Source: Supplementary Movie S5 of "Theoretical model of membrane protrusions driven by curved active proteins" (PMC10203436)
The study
The authors simulate closed membrane vesicles carrying mobile curved protein complexes that push on the membrane, as actin polymerization does, and compare the shapes with live cells.

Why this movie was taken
It is part of the live-cell comparison. A human U251 glioblastoma cell, knocked out for the curved membrane protein IRSp53, expresses GFP-IRSp53 (green) and mCherry-lifeact (red, actin filaments); overlap looks yellow to orange. Imaging is by lattice light-sheet microscopy, a three-dimensional method. There is one panel. Whether it is a rendered volume or a section, and which cell surface faces the viewer, is not stated. The printed clock runs from 0:00:00 to 0:03:16 over 100 frames, about 2 s apart if even. The scale bar reads 4 µm in the first frame and 5 µm in the last, and the framing differs, so the view changes during the movie; apparent whole-cell shifts may be due to this.

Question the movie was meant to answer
Where are IRSp53 and actin in the cell, and what, if anything, do the cell edge and surface do over time?

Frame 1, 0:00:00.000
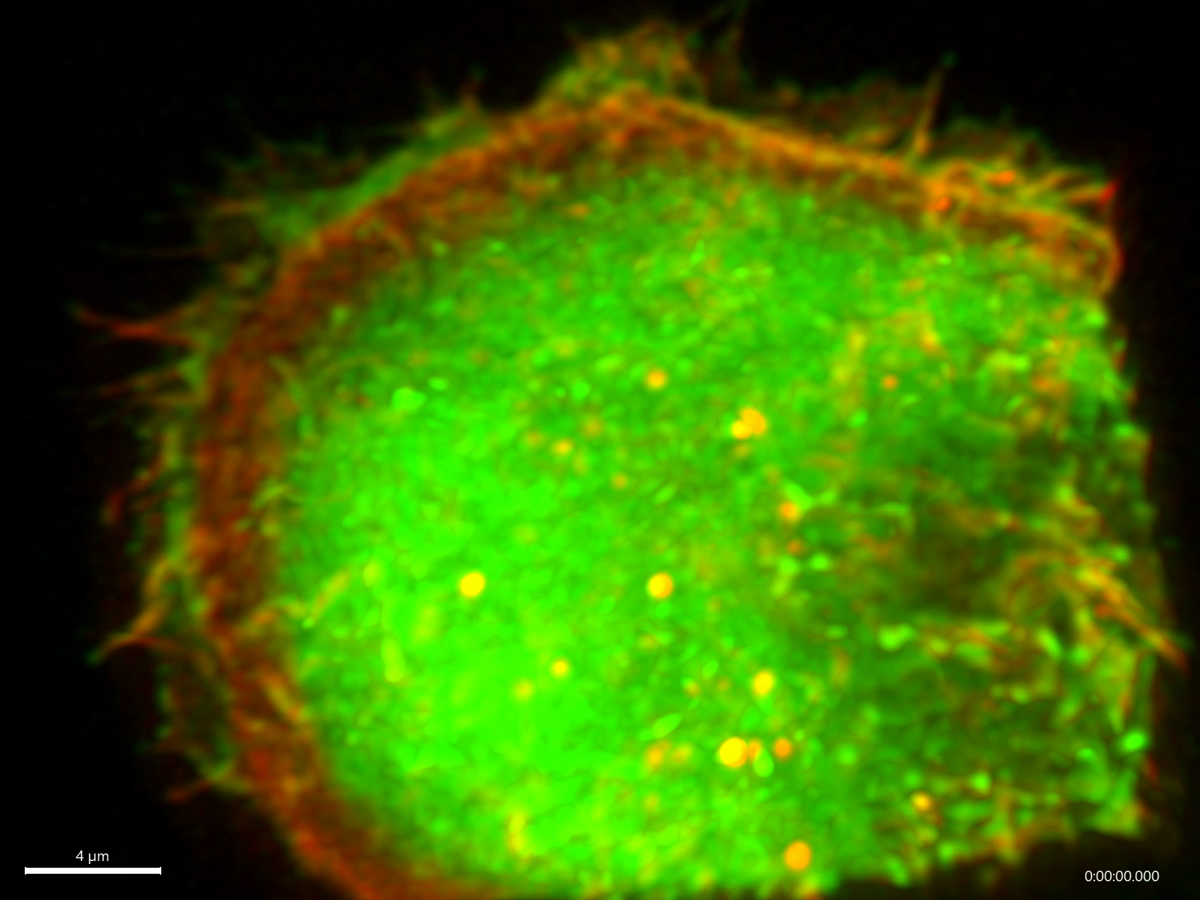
A U251 glioblastoma cell shapes its edge by pushing on the plasma membrane with polymerizing actin, and IRSp53 links the two. From other work, its I-BAR domain binds membrane that bulges outward, as inside a filopodium, and under Cdc42 control it recruits actin regulators including WAVE, VASP and Eps8 [PMC6351565]. Curvature could therefore recruit the protein that brings in more actin force, the feedback modelled in this study. Here GFP-IRSp53 replaces the missing endogenous protein, and lifeact reports filamentous actin. The movie asks whether the two meet at protrusions, and how these change over minutes.

At the start, the cell has a peripheral actin band about 2.5 µm wide. It is probably a thin, flat lamella: a companion movie of this study shows a similar band from the side, much thinner than it is wide. It looks poor in IRSp53, partly perhaps because so little cell lies there compared with the deep cell body. Beyond it, the cell extends ragged sheets and tapering filopodium-like spikes a few micrometres long. IRSp53 lines parts of these sheets and overlaps actin along several spikes, while other spikes are mostly actin, so enrichment is uneven. IRSp53 is strong and grainy across the cell body, which could be membrane-bound or cytosolic protein. Round bodies carrying both signals are probably vesicles, although autofluorescent lysosomes are possible. The straight-cut side may be the limit of the imaged volume. One frame cannot show which protrusions are growing.

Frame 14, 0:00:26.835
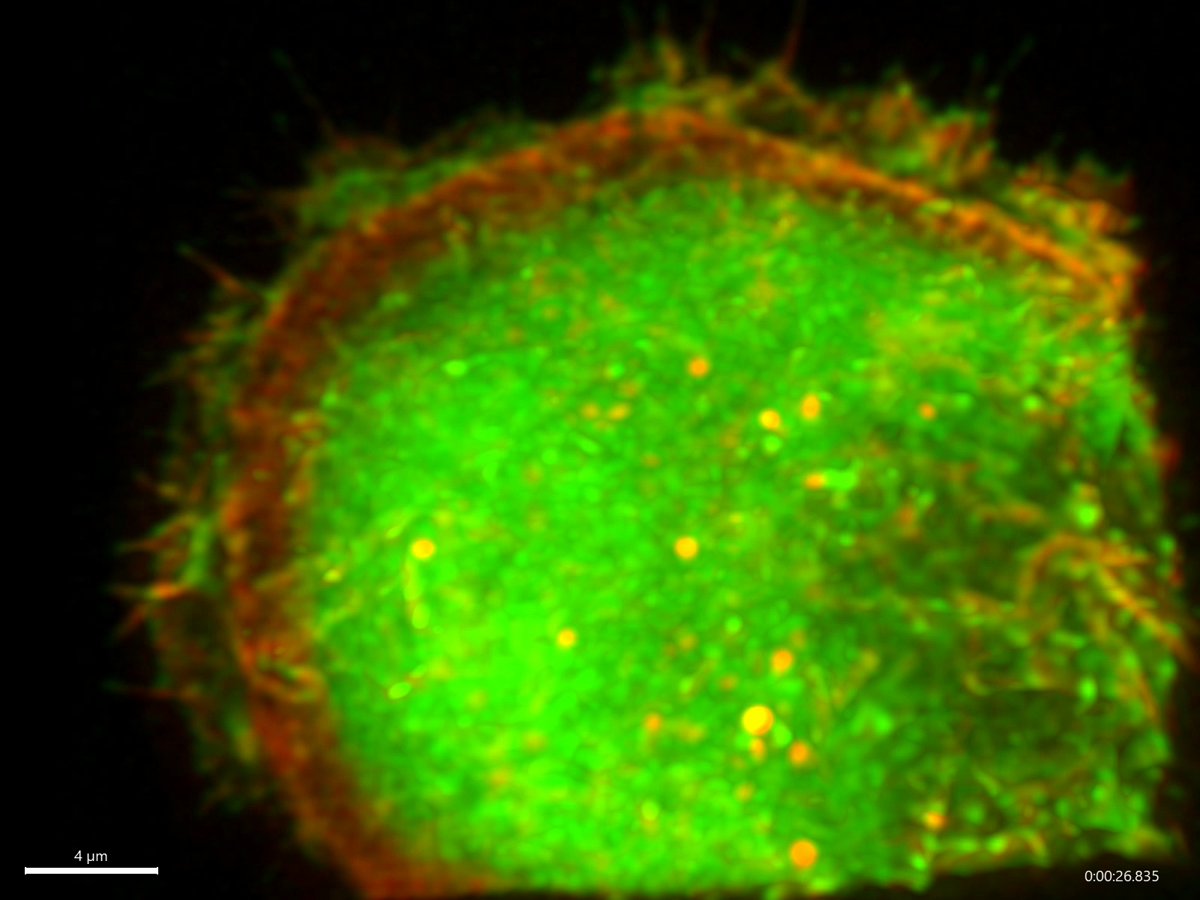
The cell remodels its thin outer protrusions within seconds while the broad actin band behind them persists, consistent with rapid actin turnover at the edge and a more stable supporting network. On the flank opposite the cut-off corner, the long actin-rich spike is still extended at 0:04 but has folded or collapsed by 0:08, too abruptly for the slow turn of the view, and by about 0:20 a thinner spike with IRSp53 at its tip stands nearby. Near the cut-off corner, spikes lying along the band give way, from about 0:12, to ragged, ruffle-like sheets. Actin fills these, and IRSp53 lines parts of their outer fringe, as expected if it helps recruit actin assembly to outward-curved membrane. A slowly tilting view could also expose more sheet, so I cannot separate true extension from unfolding. Elsewhere, faint thin spikes, some with IRSp53 spots toward their ends, now stand out.

Inside, two touching round bodies separate to more than 1 µm within about 8 s, and the largest body shifts by roughly 1 µm past a small neighbour in uneven steps. Most other bodies keep their relative positions, so these are mobile vesicles, probably carried on microtubules. IRSp53 stays grainy across the body.

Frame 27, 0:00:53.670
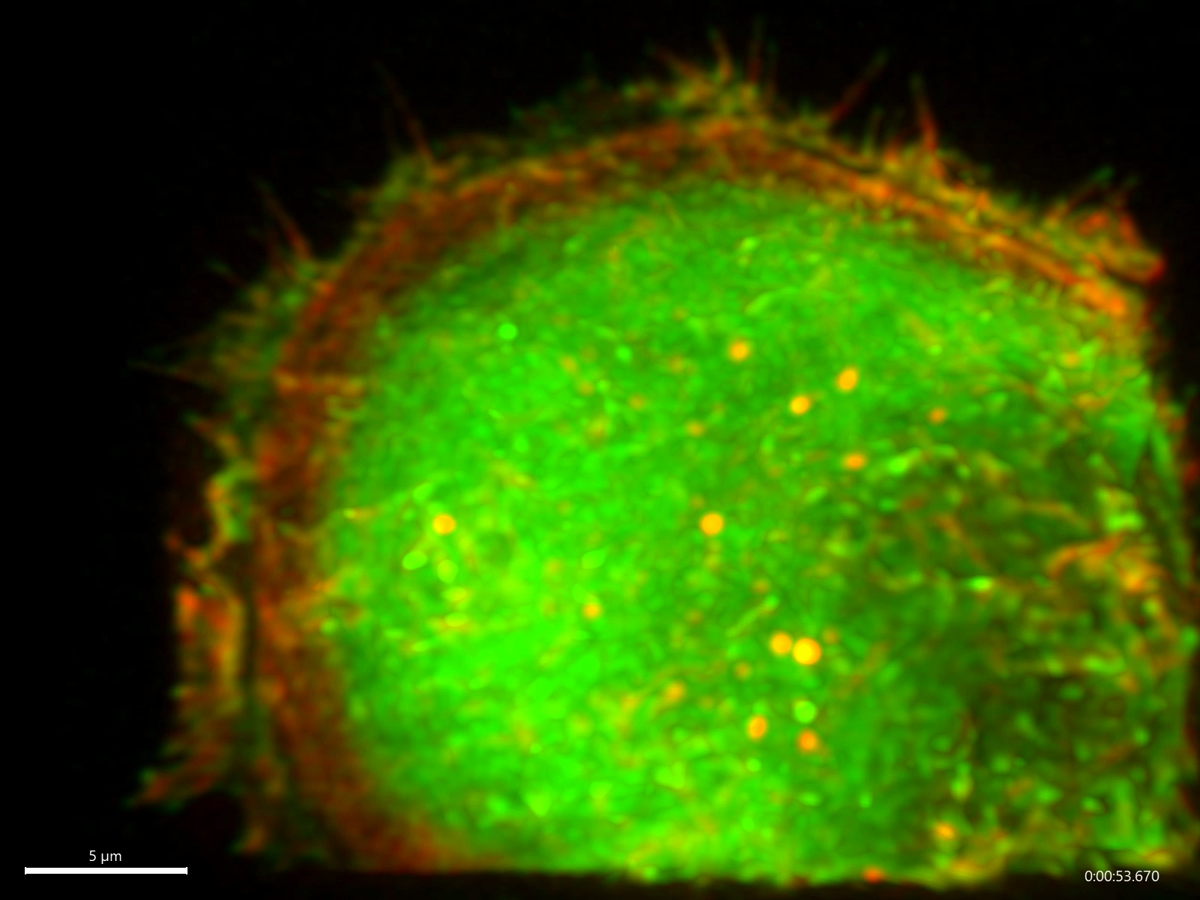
The cell switches protrusion type locally, and in both directions, which suggests that spikes and sheets are interchangeable states of one fast-turning-over edge. On the flank opposite the cut-off corner, a faint, thin sheet already spans the gap between spike groups. From about 0:37 it becomes a ruffle-like wall several micrometres long, set off from the persistent band by a dark gap, and the neighbouring spikes lose their separate outlines. Lifeact there more than doubles and IRSp53 nearly doubles by 0:54 while the band stays level, so the cell is probably assembling or folding actin into this sheet, although a sheet turned edge-on would also look brighter. Actin dominates its outer margin, whereas IRSp53 is stronger along the band-facing side and some tips, so the two only partly overlap. Toward the corner, one ruffle thins into spikes with actin-rich shafts, while its neighbour contracts into a compact fan with a dense, rounded actin edge, perhaps folding back, and IRSp53-tipped spikes. Because opposite changes occur so close together, a tilting view alone is unlikely to explain them.

Inside, the largest vesicle lurches about 0.7 µm in a single 2 s step near 0:49, meeting and passing a smaller one. A smoothly turning view cannot make such a step, so this is real transport. The two stay distinct and did not visibly fuse.

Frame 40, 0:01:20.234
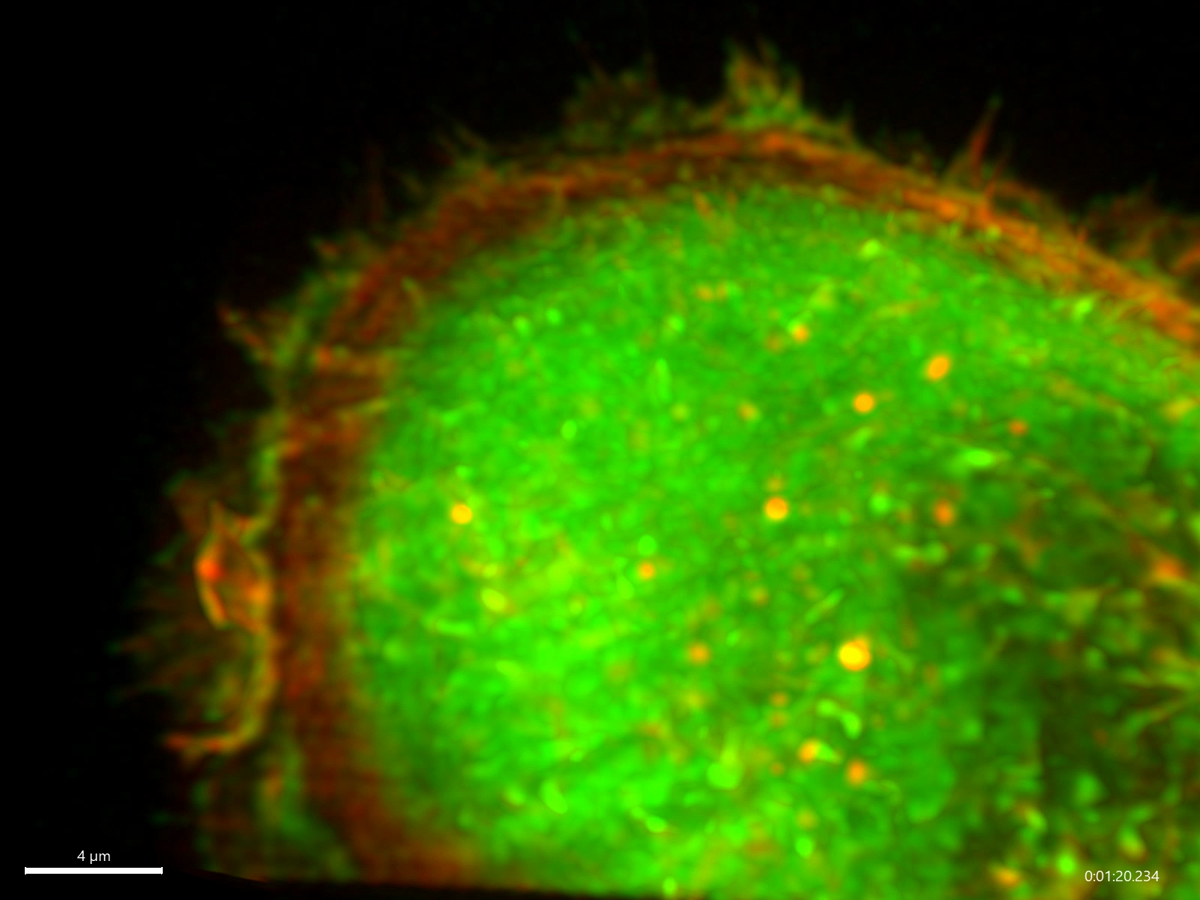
The cell folds its flank ruffle and, at the same time, pushes a new thin veil out beyond it. From about 1:06 the wall's crest-facing end compacts, then hooks, and by 1:20 its actin-rich rim outlines a near-closed loop about 2 by 4 µm. The rest of the wall bends into a curved ridge, and the dark gap between it and the band narrows. Actin assembly on one face, or myosin pulling at the base, could curl a sheet this way. A closing circular ruffle can engulf fluid by macropinocytosis, but I see no vesicle pinch off, and a tilting view may exaggerate the curling. Outside the wall, a faint sheet edged by IRSp53 appears from about 1:02 and becomes a fan of fine spikes reaching roughly 2.5 µm by 1:20. Its low actin signal suggests few filaments in a thin protrusion. IRSp53 is patchy on the loop and ridge.

At the crest of the cell, spikes give way to a fan rich in both proteins, while the band persists.

Inside, the large vesicle and its small neighbour become one spot between 1:06 and 1:12, but by 1:20 a bulge appears on the far side. The neighbour has probably passed across rather than fused.

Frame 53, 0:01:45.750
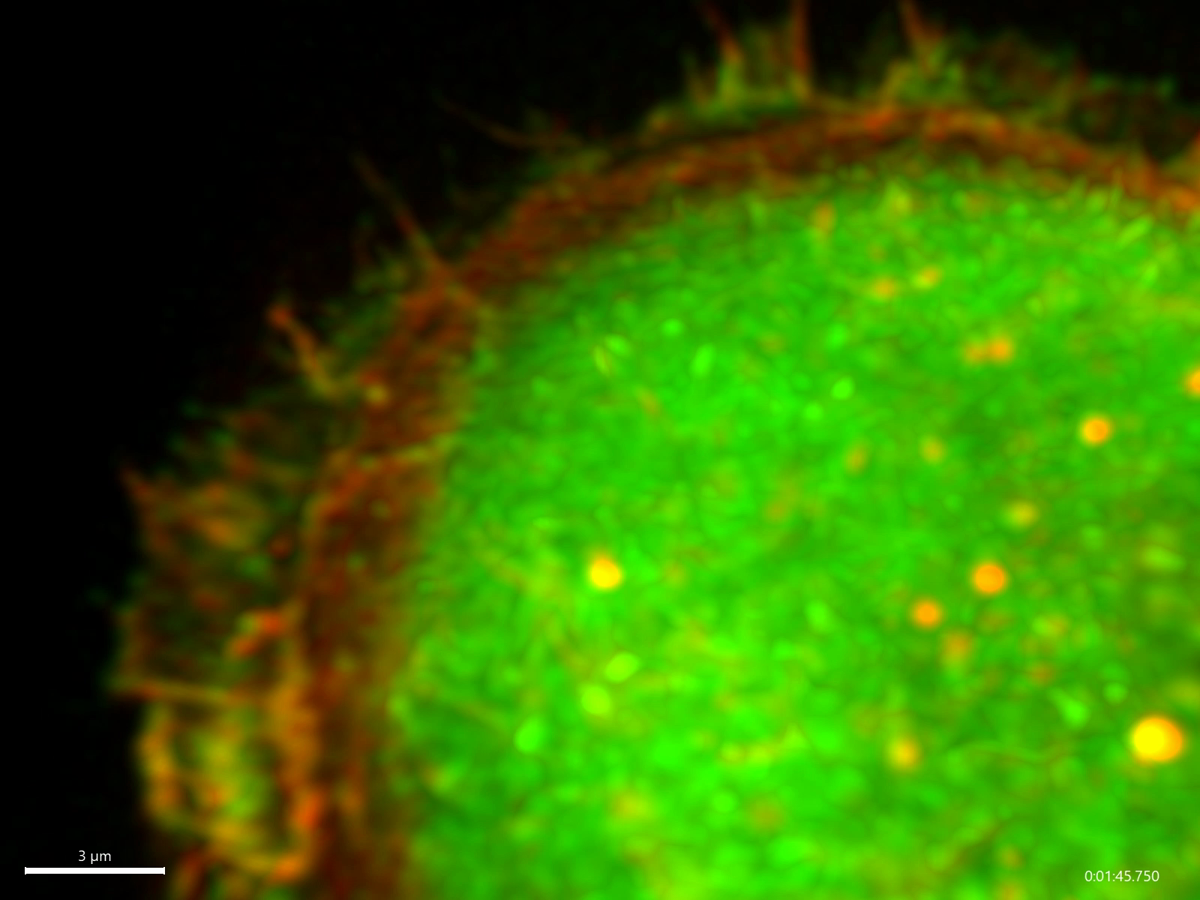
The cell opens its folded flank ruffle into a lattice instead of sealing it. By 1:28 the near-closed loop is losing its outline. At 1:46 only a short, actin-dense fragment remains near its former position, and the neighbouring ridge has become two roughly parallel actin-rich walls joined by struts, with patchy IRSp53 between them. No vesicle pinches off, which weakens the macropinocytosis reading. Probably assembly along the sheet's folds outpaces closure, although the changing view may also reveal new faces.

At the crest, a ragged, IRSp53-rich sheet yields tall actin-rich spikes from about 1:28 while IRSp53 stays stronger near their bases. A thin spike, nearly 4 µm long, now leans toward the flank, and its shaft appears to cross the persistent band.

The large vesicle and its small neighbour are clearly separate at 1:24–1:34, so their earlier merging was not fusion. They overlap again by 1:38; their continued proximity suggests tethering or a shared track.

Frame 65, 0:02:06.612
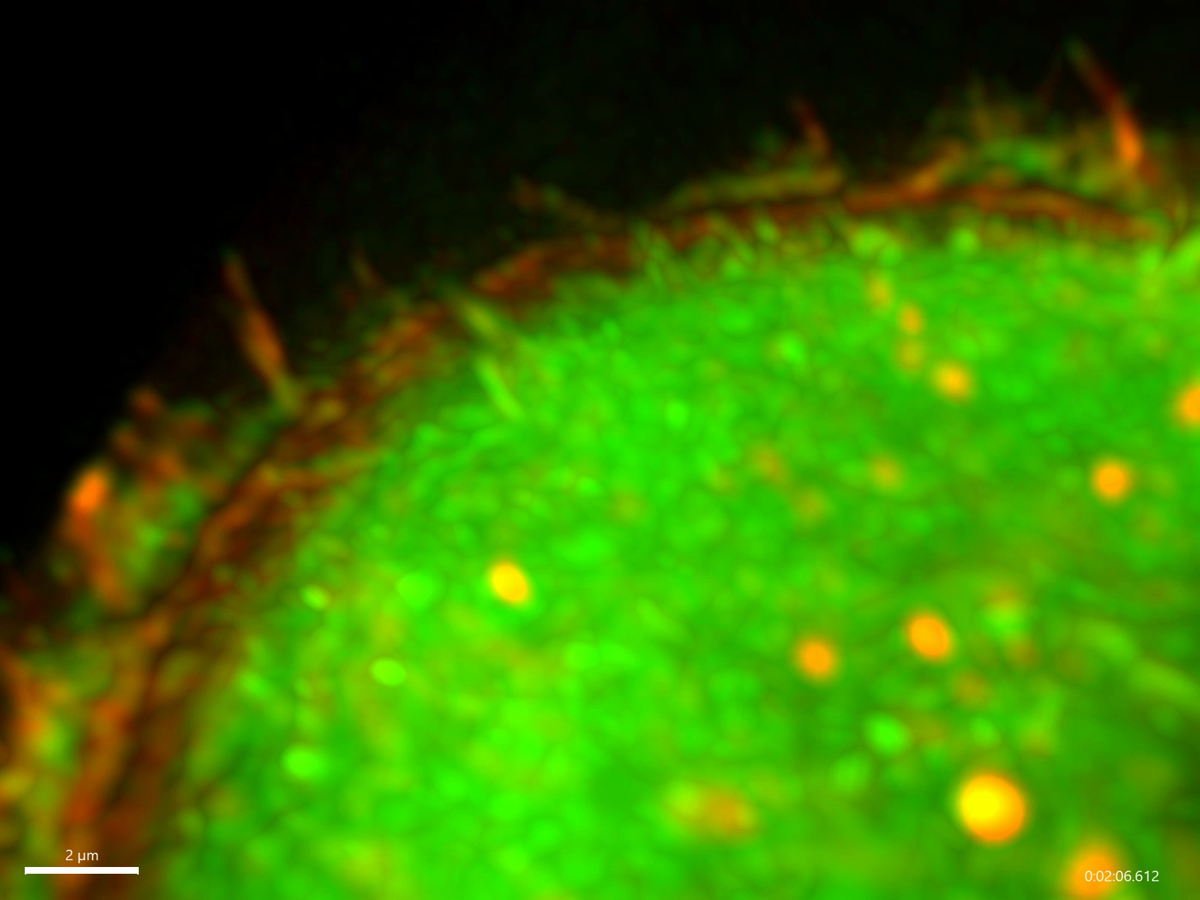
The cell gathers flank actin into a few dense foci while straightening some of its spikes. Between about 1:54 and 2:07, the outer corner of a ragged sheet becomes a compact actin-rich knob with a trailing rib, while IRSp53 stays stronger on the band-facing side. This offset suggests filaments are being bundled or compressed there, perhaps as the sheet folds, without matching IRSp53 recruitment. The remnant of the former loop joins the inner wall by about 1:54.

Nearby, the hooked protrusion becomes a straight, actin-rich spike nearly 3 µm long with IRSp53 at its base. At the crest, one spike thickens with actin while another dwindles and the sheet lowers to an IRSp53-rich ridge; the tilting view probably adds to this, and to the band's thinning. The spike that crossed the band dims outside it, leaving short IRSp53-rich rods inside, possibly surface protrusions.

The small body hidden by the largest vesicle reappears on its opposite side at 1:48, about 0.8 µm away after a single 2 s step, so it moved and did not fuse. The largest vesicle then leaves the view for some seconds; when it returns, a smaller body lies about 2 µm from it. If this is the same neighbour, stable tethering is unlikely.

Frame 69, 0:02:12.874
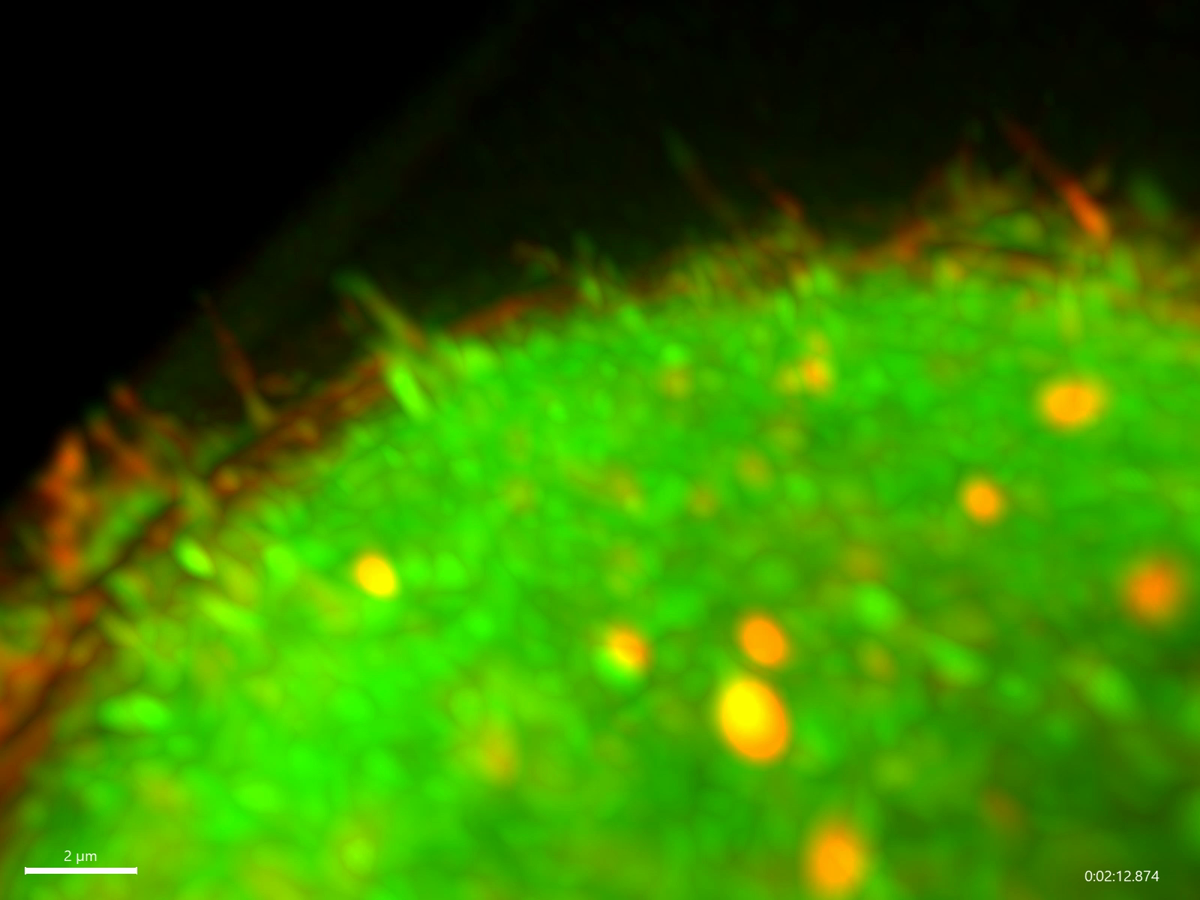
The view turns strongly over these 6 s, and this shows that the cell carries IRSp53-rich protrusions on its surface as well as at its rim. Near the flank, several IRSp53-bright ovals lengthen steadily into short rods, as finger-like protrusions would when seen first end-on and then from the side. The rods just inside the band come to project past it as a spike, and a fringe of short spikes appears along the crest. They have little lifeact, so perhaps sparse actin bundles lie within IRSp53-coated membrane, though the bright cell body behind them could mask actin. The band narrows in step with the turn, so I do not read this as disassembly.

The flank's actin-rich knob persists but looks less compact, and the straight spikes remain recognizable.

The largest vesicle and a neighbour close steadily from about 3 to 1.3 µm while other bodies shift by differing amounts, as expected when bodies at different depths are seen from a turning viewpoint. A meeting during this turn therefore says little about transport, unlike the earlier abrupt steps.

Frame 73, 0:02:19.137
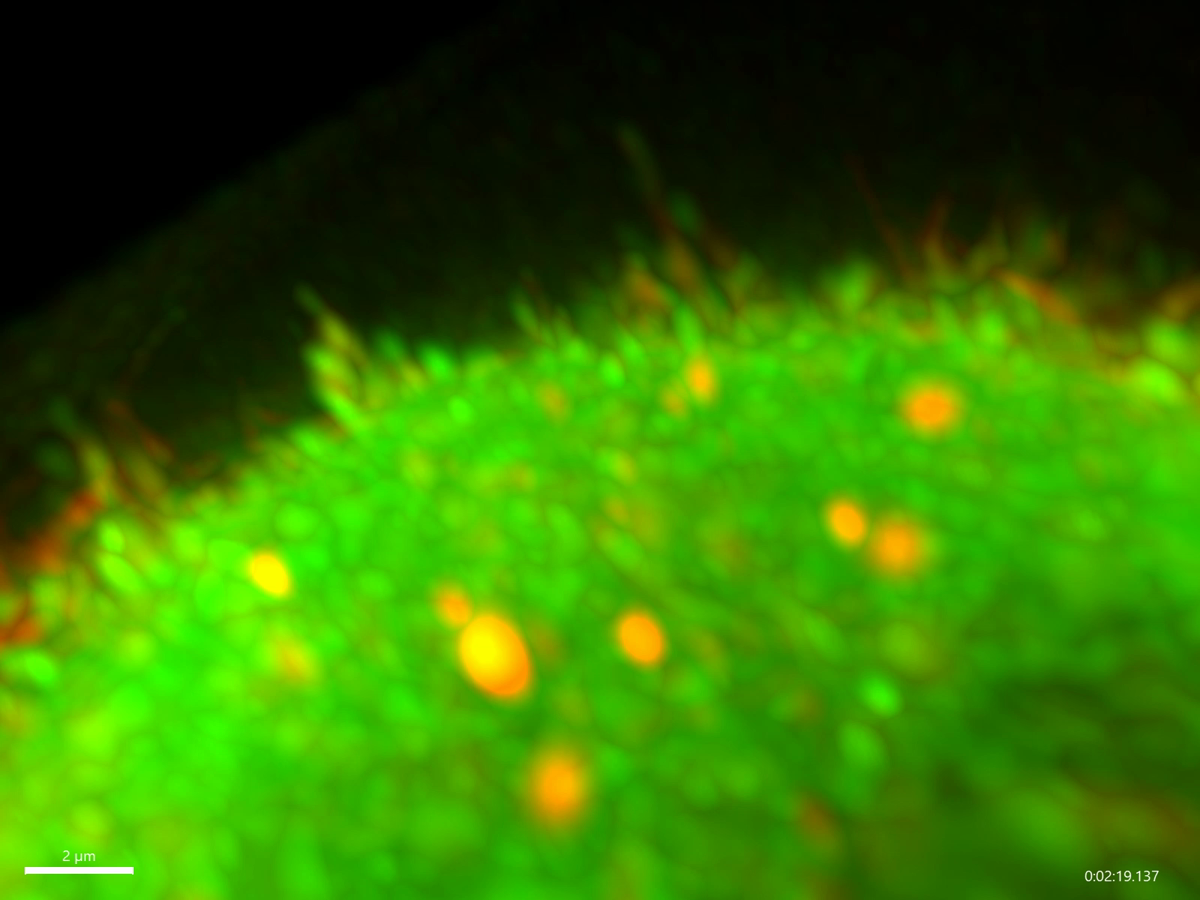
The cell's surface proves to be studded with short IRSp53-rich protrusions, as the view keeps turning and brings the membrane facing the viewer, probably the dorsal one, into profile. The peripheral actin band narrows steadily and is mostly hidden behind this surface by 2:19, leaving a fringe of short IRSp53-coated fingers along the crest. Near the flank, one rod cluster separates into several side-by-side fingers, one with appreciable actin. The grain over the body now resolves partly into ovals like those beside the rim. This favours membrane-bound IRSp53 for at least some of that signal, which I earlier left open.

The flank's actin-rich wall and straight spikes dim or sink behind the same surface, so their loss is not evidence of disassembly.

The largest vesicle and two blurrier bodies shift about 5 µm together, while several others shift only 2–3 µm. Such grouped motion suggests layers at different depths, so the new close pairings do not indicate vesicle contact.

